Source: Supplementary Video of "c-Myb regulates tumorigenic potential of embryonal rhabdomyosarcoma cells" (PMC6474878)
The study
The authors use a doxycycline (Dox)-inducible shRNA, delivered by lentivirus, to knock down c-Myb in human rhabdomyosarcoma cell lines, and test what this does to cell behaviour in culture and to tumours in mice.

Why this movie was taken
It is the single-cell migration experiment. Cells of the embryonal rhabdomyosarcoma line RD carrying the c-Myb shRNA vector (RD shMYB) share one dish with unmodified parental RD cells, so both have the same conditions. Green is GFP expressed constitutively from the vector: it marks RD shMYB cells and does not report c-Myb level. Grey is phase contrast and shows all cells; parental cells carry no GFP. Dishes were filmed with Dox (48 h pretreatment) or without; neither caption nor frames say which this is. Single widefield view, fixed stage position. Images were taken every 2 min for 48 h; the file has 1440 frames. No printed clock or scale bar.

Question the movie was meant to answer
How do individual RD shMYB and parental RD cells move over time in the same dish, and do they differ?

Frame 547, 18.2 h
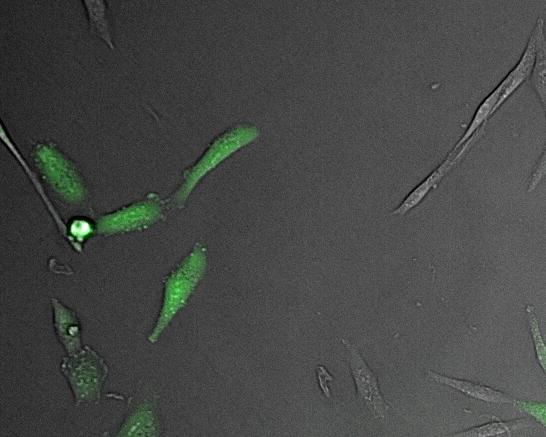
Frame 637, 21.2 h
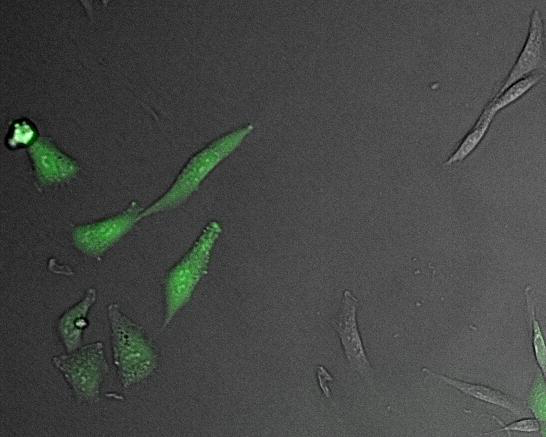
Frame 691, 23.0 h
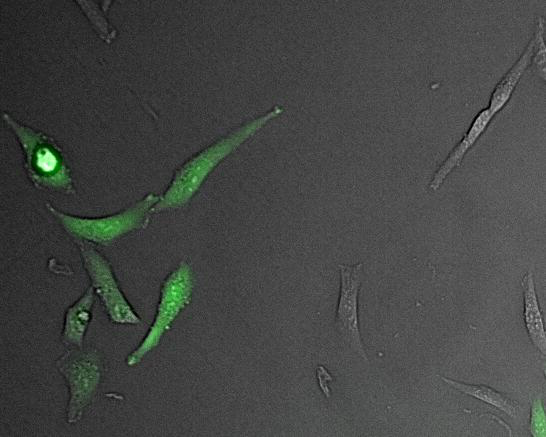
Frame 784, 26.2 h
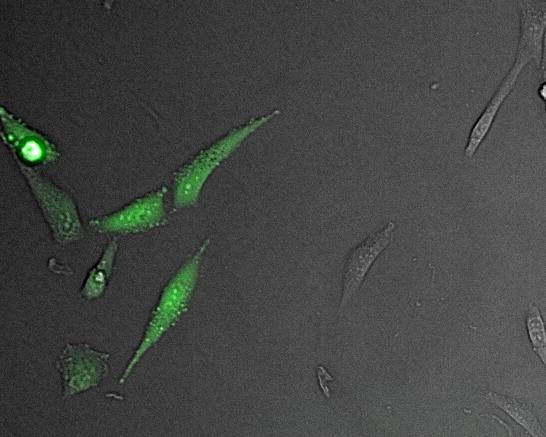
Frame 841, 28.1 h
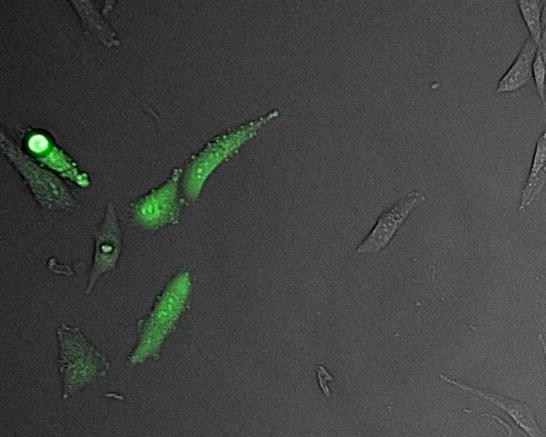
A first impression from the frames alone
The non-dividing sphere may sink into its host late in the movie (entosis-like internalisation or delayed engulfment). Frames: the sphere has a thick dark phase rim while riding its host at about 28-41 h. From about 42.5 h the rim thins and the body looks like a small ring with a dark bar or hole, within the host outline in projection. It stays GFP-bright, and by 48.0 h the host is spread around it. Established: rounded cells can enter neighbours by entosis, and dying cells can be engulfed; internalised cells can persist for many hours. Inference: internalisation would explain carriage without detachment, but flattening, a focus change, loss of refractivity or plain adhesion to the top surface fits too.

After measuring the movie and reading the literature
Carried round cell centres on host, not proven swallowed
One rounded tumour cell rode on a neighbour's edge for about a day, then moved to the neighbour's middle as its dark optical rim thinned, but the rim was already thinner wherever it lay over the neighbour, so swallowing is not shown.

The test this claim needs, depth by z-stack or membrane dye, cannot be run on a widefield movie; nor can death be tested. What follows concerns one sphere on one host.

A weakly GFP-labelled cell rounds up at about 16 h, blebs, is carried by a thin neighbour and mounts a second labelled cell at about 21-23 h, where it stays to the end. At 29-30 h it falls into several lobes and re-rounds at the host's edge, so part of it was then exposed; that it was dying is inference.

The late change is real but smaller than described. Its dark rim narrows from 5.35 to 4.26 px and its core shrinks from 255 to 227 px. The hole or bar in the core is older, and GFP constancy cannot be judged because green is clipped. The clearer event is positional: from 44.3 h host fluorescence surrounds the sphere without a break and it sits near the host's centroid, while host area stays flat.

Focus drift is not the cause: debris and a second carried object are steady. But the rim is a poor depth gauge. In 184 of 194 earlier frames, the rim lying over the host is thinner than the rim of the same sphere over bare plastic, and at 30-36 h, while it still overhung the edge, the host-side rim was already 4.24 px against 4.36 at the end. Moving to the centre therefore removes the thick, bare side and narrows the average without any sinking. The same body with no host around it also had a 4.05 px rim.

Some measurements go against this. The host-side rim had risen to 5.14 px at 40-44 h and fell afterwards. Late rims are thinner than area-matched earlier ones (4.44 v 4.81 px). From 36 h, rim depth follows being surrounded (rho -0.63) as closely as area (0.59). A short surrounded bout at 42 h did not thin it (all). Late wrapping or uptake thus remains open, at about 30%; entosis in the strict sense is least likely, since no live entry is seen.

The paper uses the movie for trajectories only; its figure of this experiment and the supplement text do not mention the event. Uptake of dead neighbours by mesenchymal cells (nearest), muscle cells and myoblasts is known, as is entosis in adherent epithelial cells. I found no rhabdomyosarcoma case. It is a single unresolved event. A confocal stack with an outside-only membrane dye at 44-48 h would settle it.

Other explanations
1. Engulfment of a dead or dying cell by the neighbour, about 25%. For: blebbing and lobing, unbroken enclosure in projection for the last 3.7 h, late fall of the host-side rim, thinning beyond area-matched earlier frames. Against: rim still thick, no vacuole wall or crescent host nucleus resolved, same host-side rim width at 30-36 h while overhanging the edge.
2. Entosis (live entry), about 5%. For: rounded cell, long persistence. Against: long riding at the edge with fragmentation; life and active entry not shown.
3. Focus shift, under 5%. Against: debris and the small carried object do not change; a parental cell rounds with a sharp rim at 1348-1411.
4. Host spreading. Against: host area flat across the step.
5. Sphere in prolonged mitotic arrest, bar as metaphase plate. For: 1 dividing parental cell shows a similar bar. Against: about 32 h round with violent blebbing; a vacuole or condensed chromatin looks the same. No DNA label; undecided, and compatible with any vertical position.

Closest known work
Nearest: PMC7864402 (opened, passages): mesenchymal and epithelial cells take up dead homotypic cells, fibroblasts at about 0.1-1% over 1-4 h, with stages from attachment to a dome over the corpse. Same: adherent non-professional host, homotypic rounded target, possible slow wrapping. Differs: heat-killed targets, fixed and stained, enclosure proven.
PMC6695441 (opened, passages): 21 normal tissue cell lines, including fibroblasts and muscle cells, engulf necrotic homotypic cells.
PMC10684882 (opened, passages): C2C12 myoblasts engulf dead thymocytes. Same: myogenic lineage. Differs: flow cytometry, not rhabdomyosarcoma.
PMC5624876 (opened, passages): entosis in adherent A431 and MCF7, with correlative EM. PMC5505699 (opened, passages): mitotic rounding drives entosis. Both: round cell and adherent host, but epithelial and proven.
Two searches naming rhabdomyosarcoma gave no such case; weak evidence of absence. What is left as new: at most one rhabdomyosarcoma example of long carriage followed by centring, with uptake unproven.

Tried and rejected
The rim measure of a check used a loose threshold and showed no change. That of a check failed when the core became a ring (its 'collapse' at 45-47 h is a segmentation error), and its small-object track jumped to the big sphere. The mitotic control of a check failed on local background. All were replaced by the local-background radial measure of a check, in which the small object is tracked only after about frame 770. The first debris box was contaminated by a dividing cell in its last bin and redrawn. GFP in the sphere was dropped as a readout (clipping). My earlier arguments that core dimming precedes centring and that size governs the rim were weakened: core mean was as low (about 116-122) when the cell was freshly round, its 90th percentile over background hardly falls (4.9 to 4.4), and size alone fails.

